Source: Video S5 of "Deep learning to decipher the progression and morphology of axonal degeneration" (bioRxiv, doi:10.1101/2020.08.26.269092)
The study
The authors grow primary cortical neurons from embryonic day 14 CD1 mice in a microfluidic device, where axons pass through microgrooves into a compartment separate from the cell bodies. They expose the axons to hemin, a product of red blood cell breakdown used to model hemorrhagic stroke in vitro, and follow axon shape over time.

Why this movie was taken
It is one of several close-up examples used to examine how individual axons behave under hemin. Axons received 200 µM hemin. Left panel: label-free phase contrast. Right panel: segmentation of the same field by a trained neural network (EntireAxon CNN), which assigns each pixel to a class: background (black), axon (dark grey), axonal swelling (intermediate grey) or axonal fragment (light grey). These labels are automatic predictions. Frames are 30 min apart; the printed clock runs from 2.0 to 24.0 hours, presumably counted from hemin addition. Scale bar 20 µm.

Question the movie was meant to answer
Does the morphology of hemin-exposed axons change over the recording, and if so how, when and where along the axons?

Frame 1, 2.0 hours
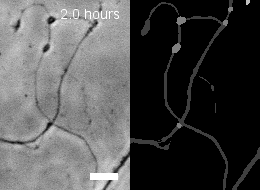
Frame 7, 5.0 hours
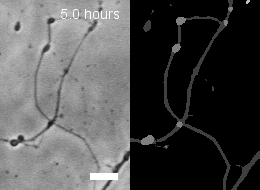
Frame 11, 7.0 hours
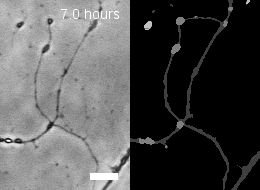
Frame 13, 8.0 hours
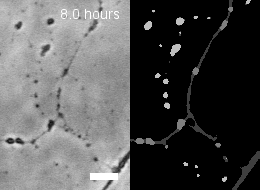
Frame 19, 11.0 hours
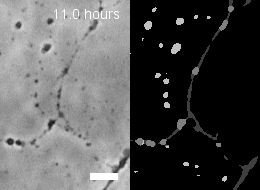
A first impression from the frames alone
Several processes fail within one 30 min interval but to different depths. The frames show the slender axon continuous at 7.0 h and a row of separate droplets at 7.5 h. In the same interval the far branch beads, the neighbour beads without fully breaking, and the junction opens. Almost nothing follows by 8.0 h. Independent damage at random times would not be expected to line up like this. A shared threshold (ATP, calcium or membrane failure) or a signal passed at contacts would. The neighbour then needs about ten more hours to lose its thin links, so beading and severing look like separable steps. The mechanism is inference, and so is whether these are one neuron or several.

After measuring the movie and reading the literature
One connected axon network collapses within half an hour
In one of four independent hemin-treated fields examined, joined thin processes broke up or beaded together around 7.0 to 7.5 h while a thick axon nearby did not; they may be branches of a single axon, and neither the cause nor any signal between axons was tested.

First, what could not be tested. No label separates branches from crossing axons, no reporter shows calcium, ATP or membrane failure, and frames come every 30 min. The test by connection gave few pairs and no support for a signal between axons: different branches of one network showed no excess agreement in S9, S4 or S5. The cause is therefore open.

What is seen is one event in one field. Six of seven stretches of a joined network change most between 7.0 and 7.5 h, and the seventh has its second-largest change there. Because one frame could mislead, I skipped frames 11-13: all seven still show a lasting change larger than at any other time, against none of four comparators, including a thick corner axon. The depths differ. The slender axon becomes droplets, the outer far branch loses nearly half its visible length, the inner far branch beads but stays mostly traceable, and the junction opens.

Several measurements trim the first account. The lower neighbour changed most at 7.0 h, though that frame is slightly sharper. Some change continued into 8.0 h. The neighbour's weakest links were already within background at 8.0-10.5 h, so ten hours of thin links is not shown, although it loses more material slowly. A clean split of beading from severing is thus not established here; swelling before rupture is known elsewhere.

The simplest reading is one axon with branches, or one bundle, entering a known rapid final phase. A front faster than about 4.5 um per minute would look the same (inference). The statistical support is thin: same-branch segments agree in S9 (p 0.018, uncorrected) but not in S4, and not significantly in S5.

It did not repeat in five other movies, of which three fields are informative. In S7, two processes share a node. The left one loses contact between 6.0 and 6.5 h (visible fraction 0.9 to 0.0) and its outer part breaks up at 9.5 h; the right one stays whole to 11.5 h and beads from 12 h. Touching processes can therefore fail hours apart, though loss of contact and beading are different events. The vehicle control was not examined.

The paper shows this field before and after in Fig. 6B, and its journal version calls such breakup instant. Beirowski 2005 and the 2021 eLife study found abrupt breakup in single axons and asynchrony between them. What remains is shared timing and unequal depth in one network: a new case of a known kind, of modest interest.

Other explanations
(a) A front running along the network inside 30 min, about 20%: stalk to distal far branch is about 190 px or 135 um (28 px per 20 um; length summed by hand), so 4.5 um/min or faster looks simultaneous. The earlier lower-neighbour change would fit; it may be partly focus. Overlaps with the best explanation.
(b) Separate axons sharing a signal at contacts, about 7%. FOR: contact at the junction; in S9, nearby segments of different networks agree in 40% of 5 pairs (p 0.16). AGAINST: different branches of one network show no excess in S9 (17%, 6 pairs, p 0.63), S4 (9%, 11 pairs, p 0.86) or S5 (43%, 7 pairs, p 0.64); and S7. All are underpowered.
(c) Coincidence of independent axons, about 12%: S9 losses spread over 2.5-14 h. Three independent processes picking one of 44 intervals would be about 1 in 2000 under uniform timing, but the event was chosen after the fact.
(d) Mechanical or medium disturbance, about 6%: no drift, and the corner axon and debris are unaffected; a tug through the junction is not excluded. S9 shows that whole-field imaging changes happen: 20 of 92 abrupt segments at 15.0 h coincide with a global rise.
(e) Segmentation artefact: rejected, since it is in raw phase contrast.

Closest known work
NEAREST: PMC8534012 (opened, passages), the journal version: same movie, same instant breakup named as a pattern. Left as new: only that the joined processes in this one field changed together and to different depths. PMC549193, Beirowski 2005 (opened, passages): single axons fragment abruptly, as a wave, while the population is asynchronous; cut or crushed nerve, not hemin. PMC8612704, eLife 2021 (opened, passages): single DRG axons thin, swell, fragment after calcium rise, asynchronously between axons; swellings exclude dextran and fragments admit it, so swelling and rupture are already separate steps. PMC7508847, Yong 2020 (opened, passages): 'rapid and near synchronous' final phase, and medium from ruptured spheroids promotes degeneration, a precedent for a passed signal; injured sympathetic axons. Abstract openings only: PMC11686342, PMC11706780.

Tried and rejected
Drift, duplicate frames, focus and segmentation as full explanations. Placing S5 in S4 or S9 by template: best match 0.41, so no wider view. First automatic step times were contaminated by moving swellings, hence the stricter filter in a check. In the S7 measurement, my background path crossed a thick axon tip (0.34-0.77 above threshold) and is invalid as a control, and the left-mid path stays high late, so only the node-side, outer and right paths, checked against a check, are used. Single searches on branch timing and on neighbour-to-neighbour degeneration gave no match.

